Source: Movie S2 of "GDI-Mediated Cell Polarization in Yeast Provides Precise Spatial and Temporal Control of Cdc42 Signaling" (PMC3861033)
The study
The authors combine a mathematical model with live imaging of budding yeast (Saccharomyces cerevisiae) to study how the GTPase Cdc42 becomes distributed on the plasma membrane through a pathway that uses the GDI Rdi1 and does not need actin.

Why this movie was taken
It follows Cdc42 over time in a living cell, for comparison with the model. It shows a control cell expressing GFP-Cdc42 (single channel, grey; brighter means more GFP-Cdc42). Cells were arrested in G1 by cyclin depletion, then released and treated with latrunculin B, which removes actin structures, in a microfluidic device. Each frame is a maximum projection of 3 z-planes 0.2 µm apart, background-subtracted, contrast-enhanced and smoothed. There are 30 frames, 30 s apart, about 14.5 min in all; the time of the first frame after release is not stated. No clock or scale bar is visible; G1-arrested cells average about 4 µm in radius. Part of another object is visible at the bottom edge; the paper does not say what it is.

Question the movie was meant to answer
Without actin structures, how does the distribution of GFP-Cdc42 at the cell edge change, if at all, after release from G1?

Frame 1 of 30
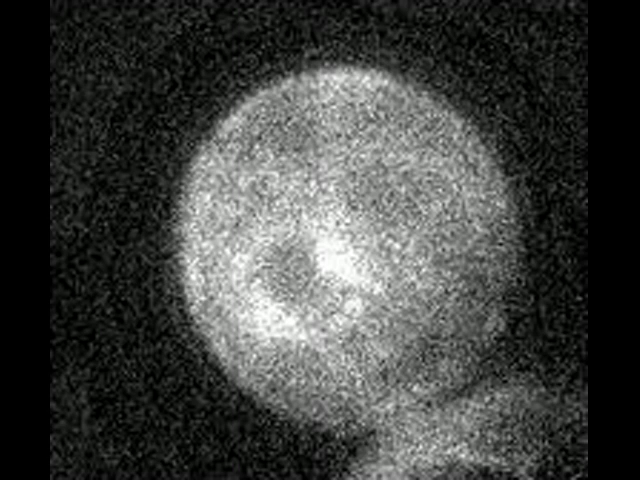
This round, unbudded yeast cell has not yet polarized: GFP-Cdc42 is spread through the cytoplasm and along a weak, nearly continuous rim at the plasma membrane, with no concentrated cap. The rim is not quite even. It is strongest over the pole opposite the neighbouring object and in a patch along one flank, roughly 1.3 times that flank's average, and weakest on the other flank; this shallow bias is not yet a polar domain. The strongest signal lies inside, in patches flanking a dimmer round compartment. These are probably internal membranes, since Cdc42 also localizes to the nuclear envelope and vacuoles [PMC12900338]; the compartment could be a vacuole or the nucleus, and this single marker cannot tell which.

From other work, Cdc42 marks the future bud site once G1 cyclin-Cdk activity rises. The GEF Cdc24, held by the scaffold Bem1, loads Cdc42 with GTP near Cdc42 that is already active, giving positive feedback. Rdi1 extracts inactive Cdc42-GDP and carries it through the cytosol, so a growing cluster can draw on the whole cell. Actin cables offer a second route by vesicle delivery, which latrunculin B should remove here. The movie therefore asks whether Rdi1 recycling and feedback can gather Cdc42 at one site. GFP reports total Cdc42, not its active form.

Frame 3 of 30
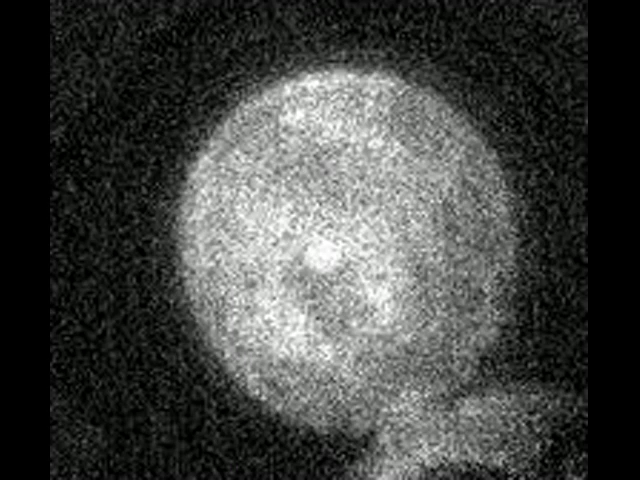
Over this first minute Cdc42 remains unpolarized at the cell edge: GFP-Cdc42 still outlines the membrane as a weak rim with no cap, so if feedback has begun, it has not yet gathered a detectable excess at one site. A diffuse patch now lies just beneath the rim, at the pole opposite the neighbouring object. It is broad, mostly inside the edge and new in this frame, so it could be passing internal membrane as easily as an early cluster.

The clearer change is internal. The elongated Cdc42-rich patch beside the dim compartment persists for the first 30 s, then gives way to a compact spot with fainter patches around it. Endomembranes probably shifted or turned, which does not need actin cables. Because the three planes span only 0.4 µm, membranes can also move out of view, so this fading does not show that Rdi1 has released internal Cdc42 to the plasma membrane.

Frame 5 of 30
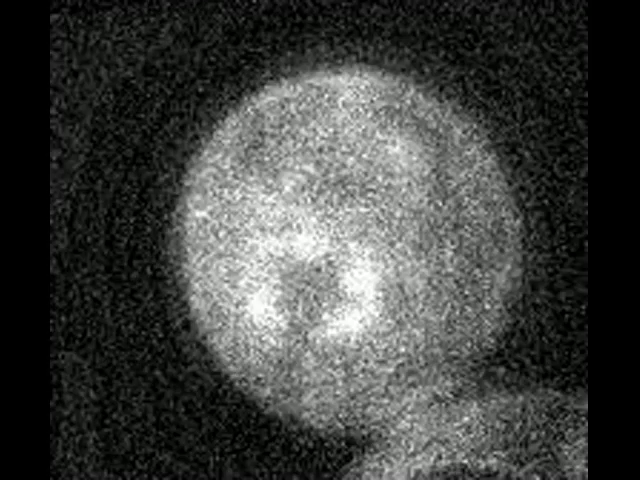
The cell still has no polar Cdc42 domain two minutes into the movie: GFP-Cdc42 remains a thin, weak rim without a cap. The diffuse patch beneath the pole opposite the neighbour breaks up into a fainter arc and then a small patch deeper inside, while the adjacent membrane gains nothing lasting. That favours passing internal membrane over an early cluster, which positive feedback would be expected to hold at the plasma membrane.

Inside, Cdc42-rich membranes now form a broken ring around the dim compartment. The compact spot broadens over the first 30 s, the patch on the side nearer the neighbour strengthens, and the opposite flank sharpens by the end. The ring fits endomembranes wrapping a vacuole or nucleus, probably turning into the thin imaged slab. Their return within a minute further weakens the idea that the earlier fading was Cdc42 released to the cell edge; nor does the brightening prove new recruitment.

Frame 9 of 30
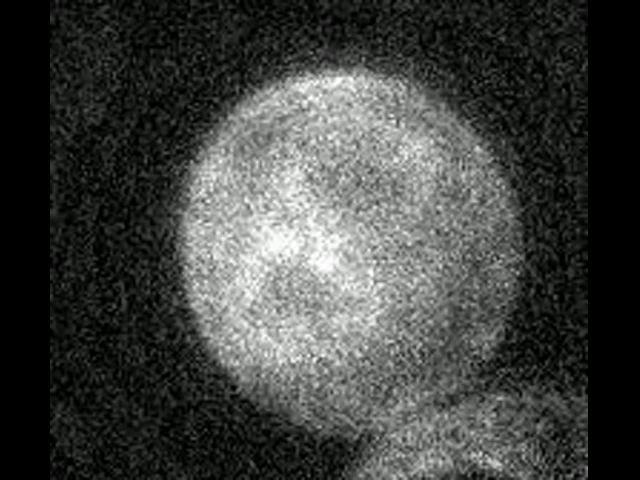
Cdc42 may be starting to accumulate at the plasma membrane, though the cell has no definite polar cap yet. The pole opposite the neighbour already carried a slight excess, and over these two minutes that stretch of rim becomes gradually brighter and more continuous, by about a tenth; unlike the earlier diffuse patch, this signal lies on the cell edge itself. A young cluster fed from the cytosol by Rdi1 could begin this way, but the excess is shallow, broad and close to the frame-to-frame flicker. It has to persist and sharpen before it counts as positive feedback.

The internal membranes keep rearranging. The Cdc42-rich patches on both flanks of the dim compartment stay prominent for about a minute, then the flank away from the neighbour fades first and the other follows, leaving most signal on the side facing the cell centre. A second, larger dim area with a faint outline lies beyond it, so the cell probably holds more than one large organelle, perhaps nucleus and vacuole. Endomembranes moving through the thin slab remain the simplest explanation; transfer of their Cdc42 to the rim is not shown.

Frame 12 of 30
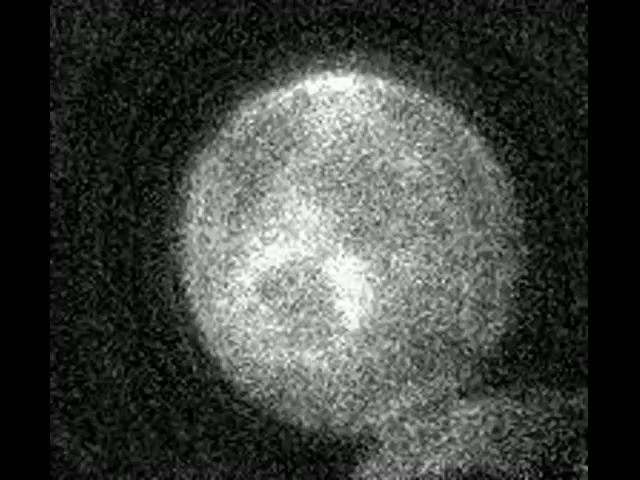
Cdc42 is now gathering at one site on the plasma membrane: the pole opposite the neighbour carries a short, bright GFP-Cdc42 cap. The slight excess there was barely distinct 30 s into this interval, then rose over the next two frames and narrowed into a bright core. The rest of the rim did not brighten with it, which argues against a change in overall brightness. The last note's broad excess now looks more like an early stage of this site, though the cap still has to persist.

Local strengthening within about a minute is what positive feedback predicts, with active Cdc42 recruiting Bem1-Cdc24 and capturing Cdc42 from the cytosol. With latrunculin B present, actin-cable delivery is an unlikely source; Rdi1 is the probable carrier, but this movie does not test it.

Internal Cdc42-rich membranes shift into two bright arcs around the dim compartment. They do not fade as the cap grows, so there is no sign that they supply it.

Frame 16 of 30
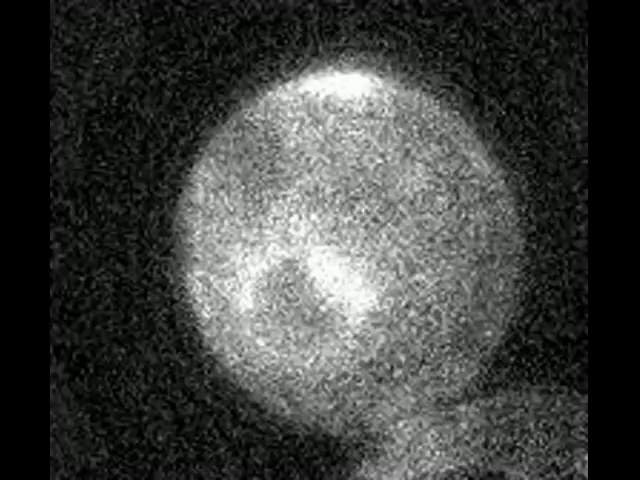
The cell has now polarized: Cdc42 holds a stable cap at the same pole, meeting the persistence test set earlier. The cap hardly changes in the first 30 s, then strengthens over the next 90 s into a denser, thicker and brighter domain, while the rest of the rim stays weak. It does not spread along the membrane: if the cell is of average size, the cap stays about 2.3 to 2.5 µm wide at half height, so new Cdc42 is packed into the same site. A patch that lasted and grew at one place fits self-reinforcing recruitment, with Bem1-Cdc24 probably keeping Cdc42 active and so protected from extraction by Rdi1. The core is now near display white, so the gain may be understated.

A diffuse Cdc42 patch lies just beneath the cap for about a minute, then fades as the cap brightens. It could be membrane near the site or part of the cap seen obliquely; the order alone does not make it the source.

The Cdc42-rich endomembranes dim, nearly close into a ring, and end as a thick band on the compartment's inner flank. The cap therefore grows without visible loss of this internal pool, which leaves cytosolic Cdc42 as the likelier supply.

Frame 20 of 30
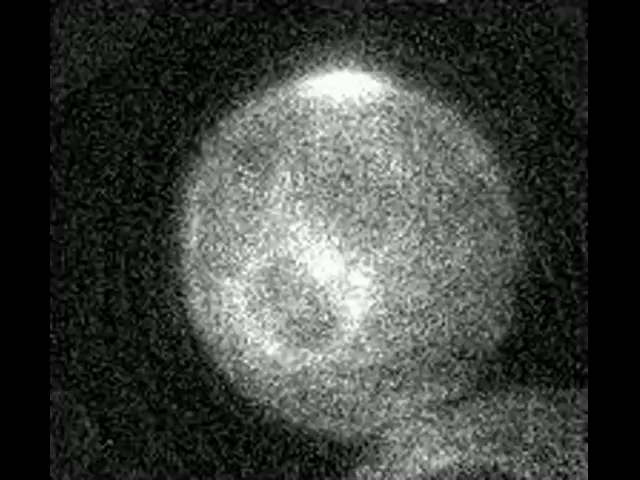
The cell maintains one polar site: over these two minutes the Cdc42 cap stays at the same pole, gains a little more brightness in the first 30 s, then levels off. It flickers between a thin and a thicker profile and ends as a dense lens no wider than before, about 2.2 µm if the cell is of average size. Because the core is near display white, continued gain in Cdc42 could be hidden. A fixed, bounded cap suggests that recruitment by Bem1-Cdc24 is now roughly balanced by lateral diffusion, GTP hydrolysis and probably Rdi1 extraction.

No second cap forms on the weak rim, as expected if one cluster outcompetes others for shared cytosolic components [PMC4728132]. The cell edge does not bulge at the cap; without actin, bud growth is not expected, so Cdc42 polarity is seen here without outgrowth.

The endomembrane band on the compartment's inner flank stays bright for about 90 s, then splits into patches while the opposite side of the ring becomes clearer. This looks like rearrangement rather than a pool emptying into the cap.

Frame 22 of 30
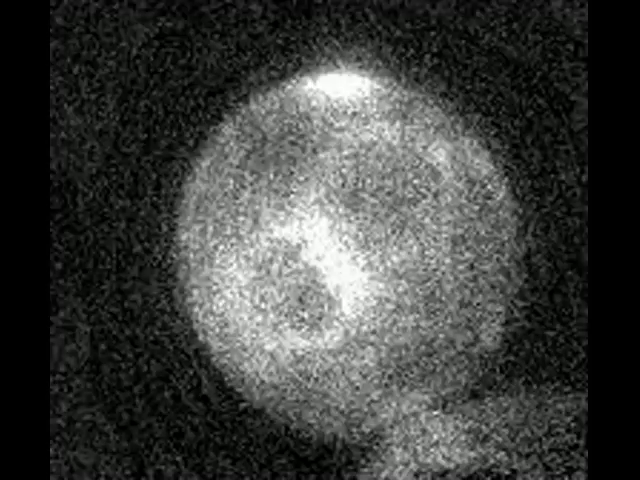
The cell keeps its single Cdc42 cap at the same pole over this minute, with no second site on the weak rim and no bulge beneath it. In the last frame the cap is clearly narrower, about 1.7 µm at half height if the cell is of average size, against 2.1 to 2.7 µm in every earlier frame since it formed, while its core stays bright. One frame cannot separate real tightening from a focus change, so the narrowing has to persist. A patch that neither spreads nor drifts still fits a steady state in which Cdc42 is continually exchanged, though total GFP-Cdc42 cannot show the turnover itself.

The endomembranes change more. The separate patches on the compartment's inner flank first gather toward the end nearer the cap, then form one continuous bright band along that flank, while the opposite side of the ring becomes more diffuse. The band lies between this compartment and the second dim area, so it may be membrane pressed between two organelles, possibly nucleus and vacuole. Its return beside a persisting cap strengthens the case for membranes moving through the thin slab rather than an internal pool draining to the pole.

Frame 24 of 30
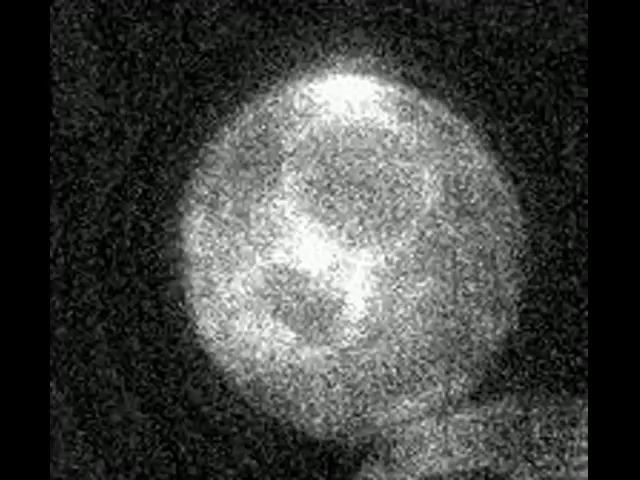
The cell keeps its single Cdc42 site, but signal there now reaches deeper. The cap first thins and dims for 30 s, with a faint haze beneath it, then returns as a thick domain extending inward to the second dim compartment. If this cell is of average size, that depth is roughly a micrometre, too thick for a plasma membrane patch seen edge-on. The cell may have tilted or shifted focus so that the cap is seen obliquely, or Cdc42-bearing membranes may lie beneath it. Vesicles can still reach the site by diffusion without actin cables, but none are resolved. The rim and interior also look somewhat brighter in the last frame, so the thickening alone does not show renewed recruitment.

The second compartment gains a nearly complete Cdc42 outline from the cap's underside to the internal band, which supports its being a separate membrane-bound organelle. The band itself dims, then re-forms as two unequal lobes, again without loss of the cap.

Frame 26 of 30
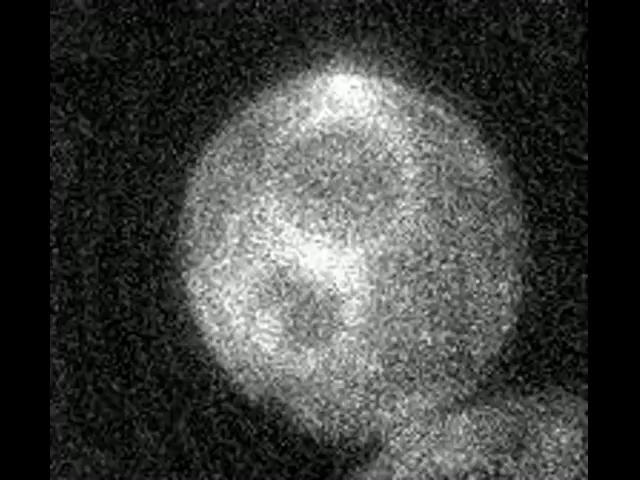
The cell remains polarized at the same pole, but its Cdc42 cap now appears weaker and more concentrated at the centre. The cap narrows over the first 30 s while its core stays bright. In the next 30 s the core dims, leaving a small peak with diffuse shoulders that reach inward. Cdc42 could be leaving the site faster than Bem1-Cdc24 recaptures it, through Rdi1 extraction or lateral spread. However, the internal band dims and the cell edge blurs at the same time, so a focus shift or tilt is at least as likely. No second cluster appears, so there is no sign that Cdc42 has moved to a rival site. The pole looks slightly more pointed, but its edge is too blurred to call this outgrowth.

The two lobes of endomembrane merge into one oblique band between the compartments, and the second compartment's outline becomes less distinct. This fits the same organelles shifting through the imaged slab; because band and cap fade together, neither appears to be filling from the other.

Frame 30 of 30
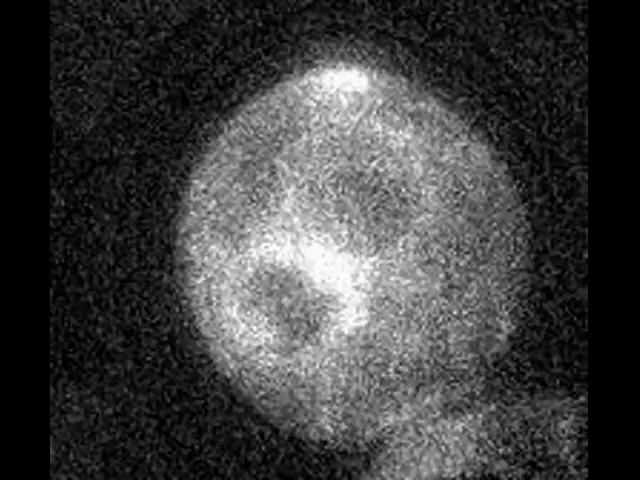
The cell ends the movie still polarized, but its Cdc42 is now held in a smaller cap at the original pole. The cap regains a little brightness within 30 s and looks deep, yet it does not return to its earlier extent. It narrows over the rest of the interval from about 1.8 to 1.5 µm, if the cell is of average size, leaving a small bright lens on the plasma membrane in the final frame. When the cap first formed it had a similar peak brightness but was about 2.4 µm wide, so the site has tightened. Blurring should widen a cap, so defocus alone does not explain this, although tilt could contribute. Another latrunculin-treated control cell of this study, imaged with Bem1-GFP, also tightens a broad cap. Competition for limited Bem1-Cdc24 or negative feedback could trim the cap; this movie cannot tell them apart. As the lens sharpens, the deeper signal fades along with the nearby outline of the second compartment, so part of that depth was probably endomembrane or an oblique view of the cap.

The band between the compartments shifts, dims briefly and returns thick and bright beside the cap, again arguing against a draining pool. The pole tapers slightly, but no bud emerges.

Overall, Cdc42 went from a weak rim with only a slight bias to a single cap that lasted about 9 minutes with latrunculin B present. That fits Rdi1 recycling with Bem1-Cdc24 feedback, though one control cell cannot show that Rdi1 is required.

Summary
Cdc42 breaks the cell's symmetry by concentrating at one plasma membrane site. From other work, Bem1-Cdc24 reinforces Cdc42 activation where active Cdc42 already sits, while Rdi1 extracts inactive Cdc42 and returns it through the cytosol. This route could work under latrunculin B, which should remove actin-cable delivery.

At 0 min GFP-Cdc42 forms a weak, nearly continuous rim, with more on internal membranes. The pole opposite the neighbouring object already carries a slight excess, which rises a little by 4 min and becomes a distinct cap by 5 to 5.5 min. The cap is denser but no wider at 7.5 min and levels off soon after. It holds its place and looks deeper at 11.5 min. From 12.5 min it is narrower and weaker, and it ends as a small lens at 14.5 min. The rest of the rim dims by about a tenth over the movie, somewhat more than the cell as a whole; Cdc42 drawn into the cap could contribute, but bleaching and contrast scaling are not excluded. No rival cluster or bud appears. Times count from the first frame, not from G1 release. Internal Cdc42-rich membranes rearrange throughout, with no sign of draining into the cap.

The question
GFP-Cdc42 at the cell edge changes from a weak rim with a slight bias to a single polar cap. The movie answers this clearly for this cell: frame 1 shows no cap, frame 9 an ambiguous excess, frame 12 the first strong cap, frame 16 a denser one, and frames 24 and 30 its persistence at the same pole. If the cell is of average size, the cap is about 2.3 µm wide at half height in frame 16 and about 1.5 µm in frame 30. Saturation may exaggerate the first value, but the unsaturated early cap in frames 12 and 13 was just as wide.

The mechanism is not answered. Rdi1 was not removed, active Cdc42 was not reported, and loss of actin was not imaged. In other work, Cdc42 exchanges more slowly without Rdi1 [PMC4728132], yet an engineered Cdc42 expected to escape GDI extraction still polarizes in budding yeast [PMC4383620]. One cell cannot show how general this is.

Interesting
1. The cap tightens late, ending about a third narrower than at its formation with similar peak brightness. A control cell with Bem1-GFP in the same study also narrows its cap, from roughly 3.6 to 1.5 µm if of average size. Competition for limited components or negative feedback could do this. In other work, clusters under latrunculin repeatedly assemble and disassemble, and negative feedback can dissolve clusters [PMC4728132]; this one only shrank. Confidence in the narrowing is moderate, in its cause low. Full-depth unsaturated stacks with labelled Bem1 and an active-Cdc42 reporter, in normal and feedback-defective cells, would test it.

2. A Cdc42-rich band recurs between two dim compartments, clearest in frames 24 and 30. It may be endomembrane pressed between nucleus and vacuole, holding a reserve pool; Cdc42 is known at both membranes [PMC12900338]. The band is clear; its identity and role are guesses. Vacuole and nuclear-envelope markers would identify it, and photoactivating Cdc42 there would show whether it reaches the cap, with and without Rdi1.

3. The capped pole is slightly tapered by frame 30, compared with the rounder outline in frame 1. The Bem1-GFP control cell also becomes pointed toward its cap under latrunculin B, which makes chance tilt a weaker explanation, although glare from the cap exaggerates the outline. Cdc42 might locally alter the wall or cortex without actin. Confidence is moderate for the shape, low for the cause. Cell-wall labelling, three-dimensional outlines and longer imaging, compared with uncapped cells, would distinguish these.

